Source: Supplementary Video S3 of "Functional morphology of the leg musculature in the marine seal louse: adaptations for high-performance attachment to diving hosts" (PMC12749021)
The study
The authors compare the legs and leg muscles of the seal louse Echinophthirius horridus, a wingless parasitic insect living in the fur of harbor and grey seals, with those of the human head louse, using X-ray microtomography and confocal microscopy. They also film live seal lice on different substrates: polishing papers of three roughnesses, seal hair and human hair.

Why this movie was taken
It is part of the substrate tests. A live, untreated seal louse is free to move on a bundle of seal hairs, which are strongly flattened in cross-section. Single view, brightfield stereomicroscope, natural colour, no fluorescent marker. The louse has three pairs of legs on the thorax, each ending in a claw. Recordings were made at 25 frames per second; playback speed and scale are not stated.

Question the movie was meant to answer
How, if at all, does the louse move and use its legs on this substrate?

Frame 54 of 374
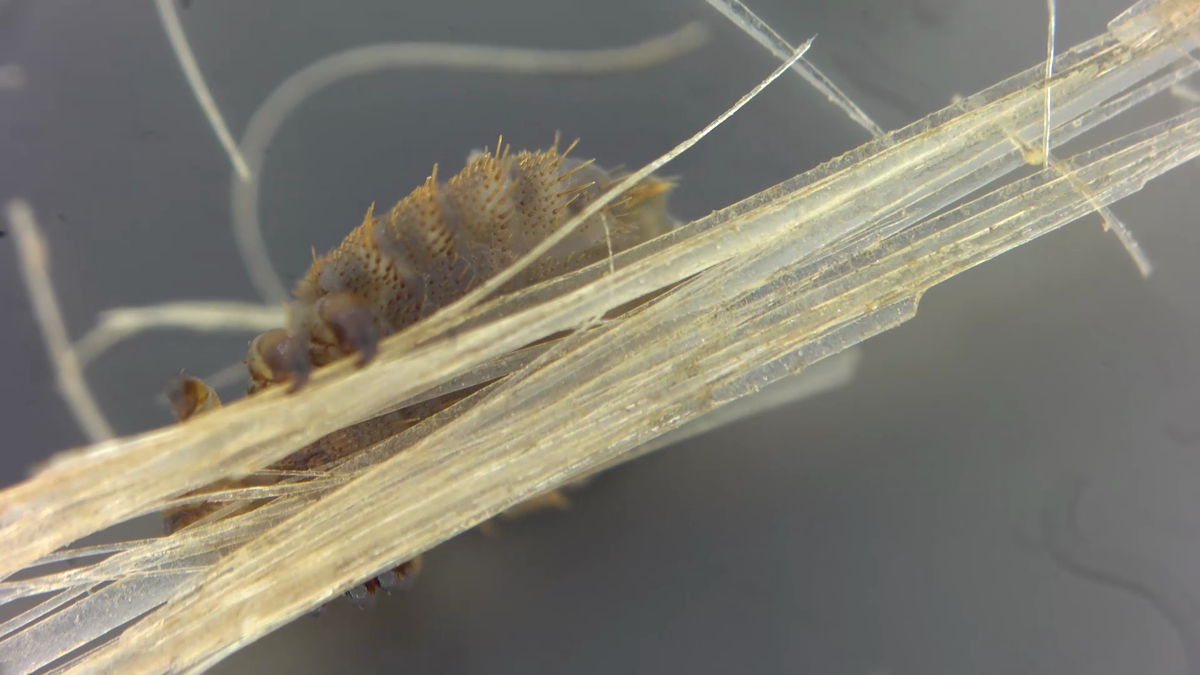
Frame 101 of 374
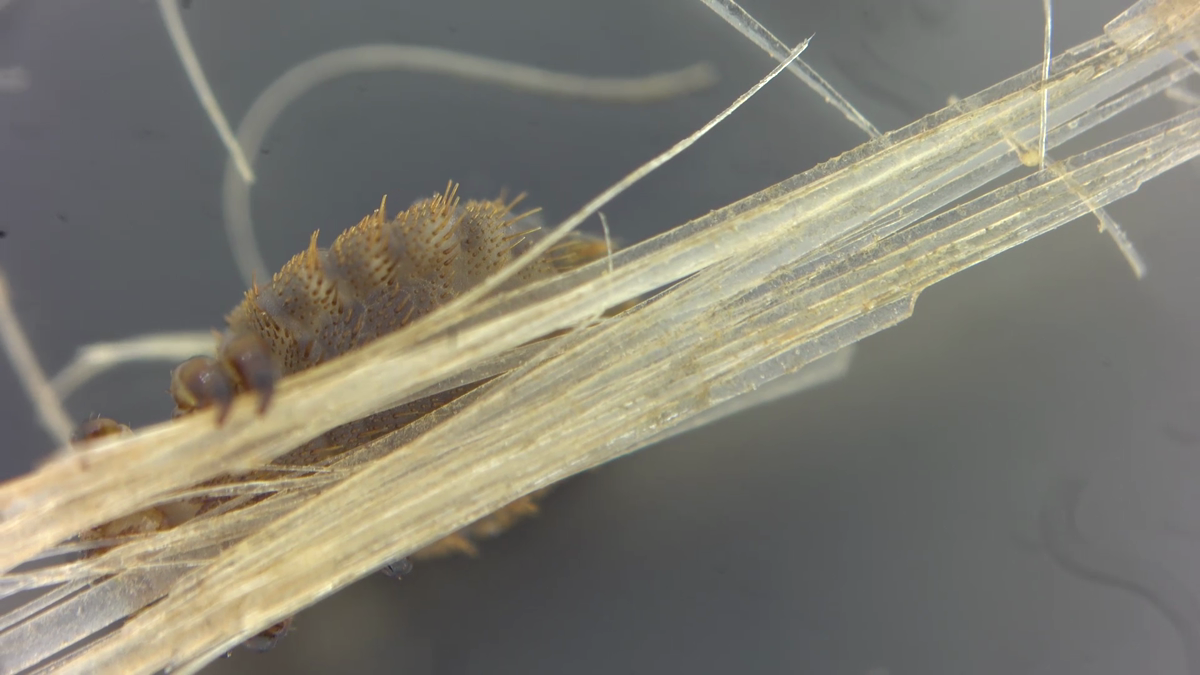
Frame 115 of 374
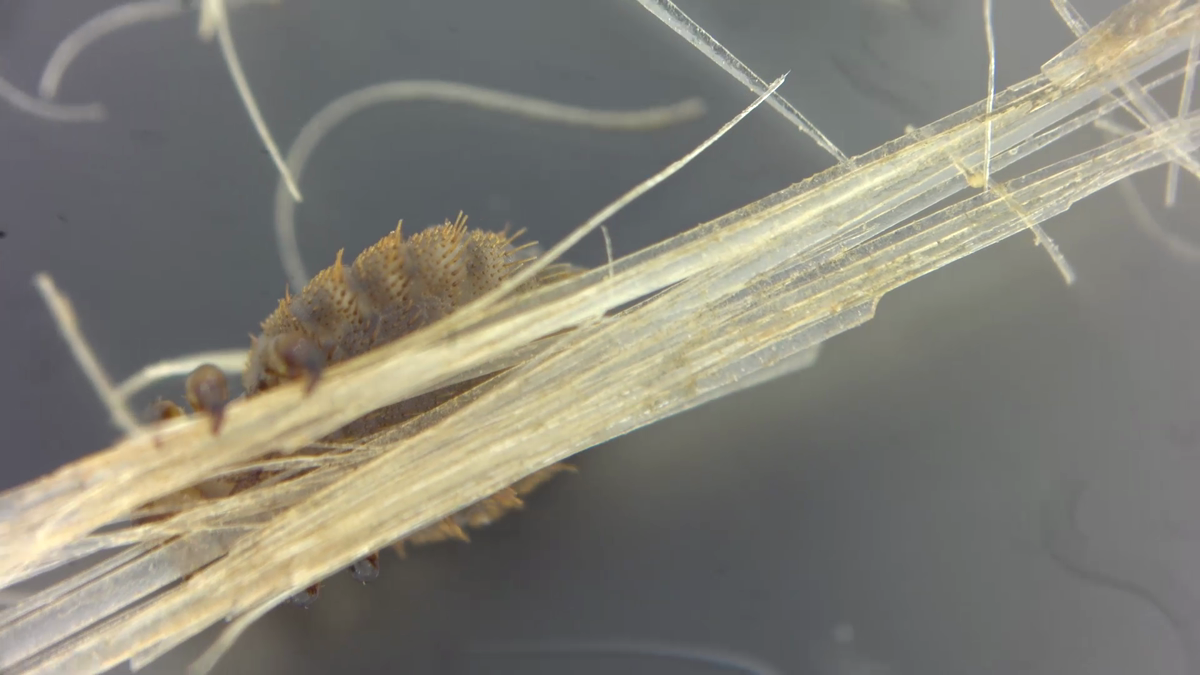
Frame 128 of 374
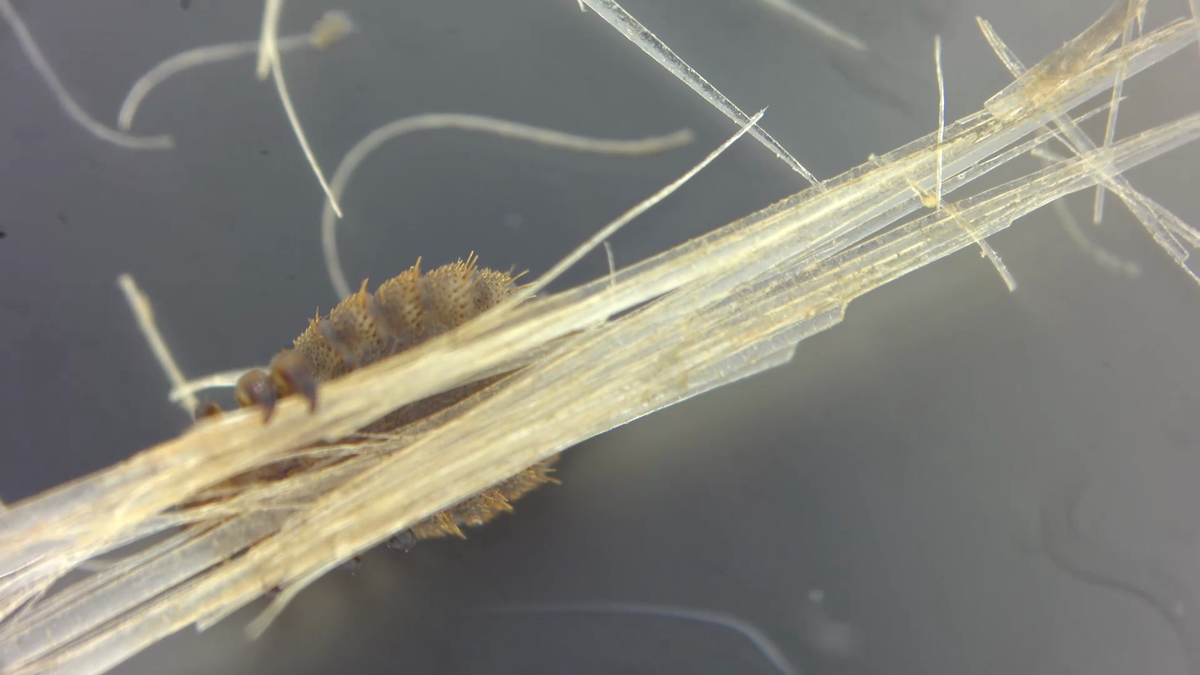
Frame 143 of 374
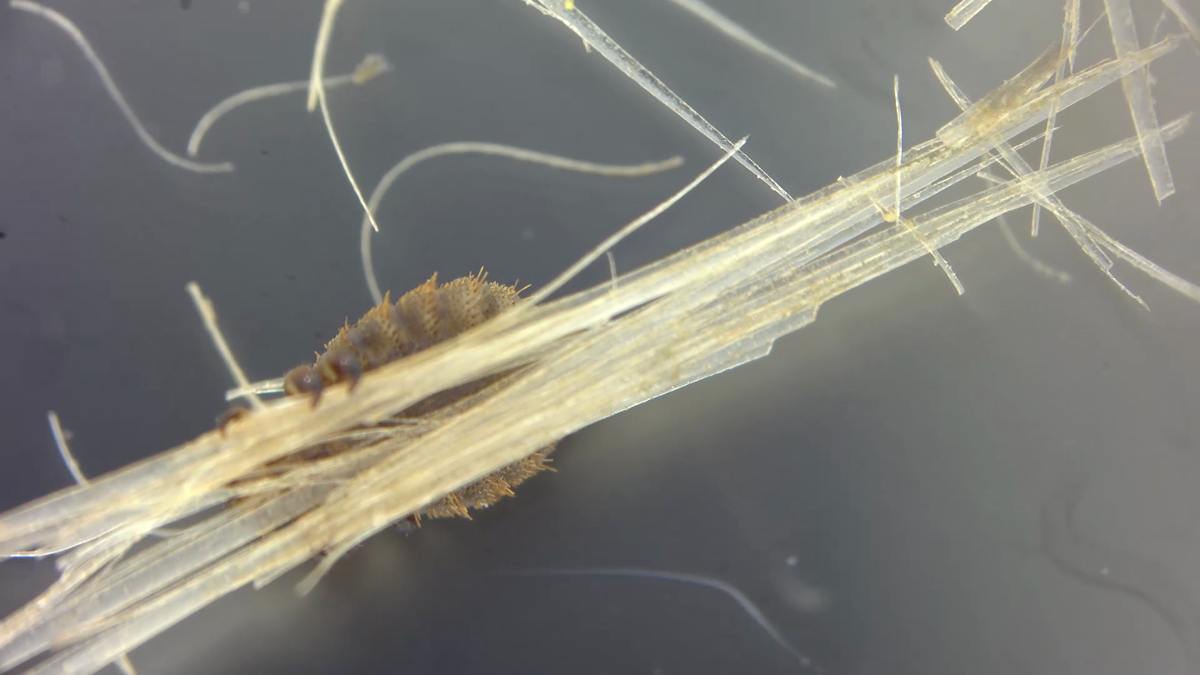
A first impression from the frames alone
Step order on one flank reverses twice while a diagonal foreleg-midleg pairing seems to persist. Seen: the near legs step hind-mid-fore at the start. After the hindleg step near frame 54 the foreleg lifts next (frame 64), then the midleg (by 75), then the hindleg (about 86), and this fore-mid-hind order repeats. Around frames 270-276 the midleg and foreleg step in succession while the hindleg is left behind, and the order is hind-mid-fore again by 315. Earlier notes found the near foreleg stepping within a few frames of the opposite presumed midleg in most cycles. Known: walking insects generally step back to front on each side. Inference: the diagonal coupling may be the stronger rule, with hindleg phase free to drift or slip by one delayed step. Few cycles are available and far-leg identity is uncertain.

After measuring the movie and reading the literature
Louse leg order flips, diagonal pair mostly together
In one seal louse walking on seal hair, the stepping order of the three legs on one side changed twice in eight cycles, while nine of ten front-leg steps on that side fell close to a step of the opposite middle leg, much as in known slow-walking insects.

This is one louse in one clip. The other movies cannot test the finding: one shows a flat surface without real walking, the other a hair held by one flank.

The louse crawls through a bundle of seal hair, gripping on both sides. I removed camera pan and zoom and drew a kymograph along the bundle edge, which shows stance and jumps of the near claws.

The step order is as the first reader described. Of eight near-hind cycles, two run hind-mid-fore (30-54 and 283-331), five run fore-mid-hind (54 to 244) and one is mixed, with two fore steps (244-283). I found no missed hind step. Some labels rest on gaps of 2-4 frames, close to the scoring error.

The diagonal pairing is partly upheld. Nine of ten near-fore steps lie within 10 frames of a far-mid step, seven of them within 4. The tenth, at 305, is unpaired and lay outside the test window. On the nine, the mean gap is 3.8 frames against 9.0 for shuffled trains (p = 0.0003). One short far step at frame 63, clear at high zoom, carries part of this; without it p = 0.01, which would not survive correction for ten leg pairs. The other nine pairs did not beat shuffling. The mirror diagonal could not be tested because the far foreleg is hidden.

I read the reversal as ordinary. Three legs of similar period have only two cyclic orders, so when fore and hind of one side step close together a few frames decide which is seen. In the reversed stretch the foreleg follows the hindleg by 2-19 frames, and the mid-hind phase glides rather than jumps at onset. That is inference. Against it, near fore and near hind are not significantly coupled over the clip, so a clean tripod is not shown, and a real front-to-back wave is not excluded. The idea of a specially free hindleg is not supported: fore against mid is as scattered as mid against hind. The cause of the shifts is untested.

The authors already report fore-first stepping and a tripod gait, unmeasured; in this clip the order is less constant than 'consistently' might suggest. The nearest other paper opened is a model of insect walking in which, at slower speed, only some diagonal influences cooperate and those pairs become strictly synchronous. What is left as new is a small set of step times in a seal louse on hair. A blind six-leg record of several lice through a clear support would decide whether the wave truly reverses.

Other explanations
1. A true temporary front-to-back wave, about 0.12. For: over frames 64-283 fore-to-mid lags are 6-22 and mid-to-hind lags 7-15 frames, fairly regular. Against: mid-hind phase glides at onset, and the same events read as a back-to-front wave whose total lag slightly exceeds one period.
2. Missed or false near steps create the changes, about 0.05. Against: near hind and mid traces are continuous in the kymograph. For: a few labels depend on 2-4 frames.
3. The diagonal pairing is a chance or scoring effect, about 0.2 (can coexist with wandering phases). For: scoring was not blind, one pair of 10 stands out, Bonferroni p is about 0.003 with the frame-63 step but about 0.10 without it, and F305 was outside the tests. Against: 7 of 10 steps within 4 frames.
4. Uneven hair forces individual grip searches that shift phases. Untested; it would be a cause of the main reading, not an alternative to it.

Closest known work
Nearest opened: PMC12749021 (source, passages read): same behaviour, tripod and forelegs first, unmeasured. PMC7205325, Schilling and Cruse 2020 (passages read): model of insect walking; at slower speed only two of four diagonal influences cooperate and those diagonal pairs show 'quite strict synchronies', within a tetrapod-tripod continuum. Same: one tight diagonal. Differs: no louse or hair, and no same-side order flip in the passages read. 
Abstract only: PMC6598772 (one continuum of coordination in Drosophila), PMC8427173 (panarthropods, patterns vary smoothly with speed), PMC8450536 (direct and retrograde waves), PMC10770372 (seal louse attachment). 
Left as new: step times and two order changes in one seal louse on hair. No louse gait analysis came up in two louse searches.

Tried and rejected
First registration runs were too slow or failed, replaced by half-resolution matching. Far-foreleg times were not used, as only a few doubtful steps were visible. Nine other leg pairs tested and not above shuffling. MOESM5 was inspected for repetition and dropped, as only one flank holds the hair. Not run: blind re-scoring, and a re-test with F305 included.

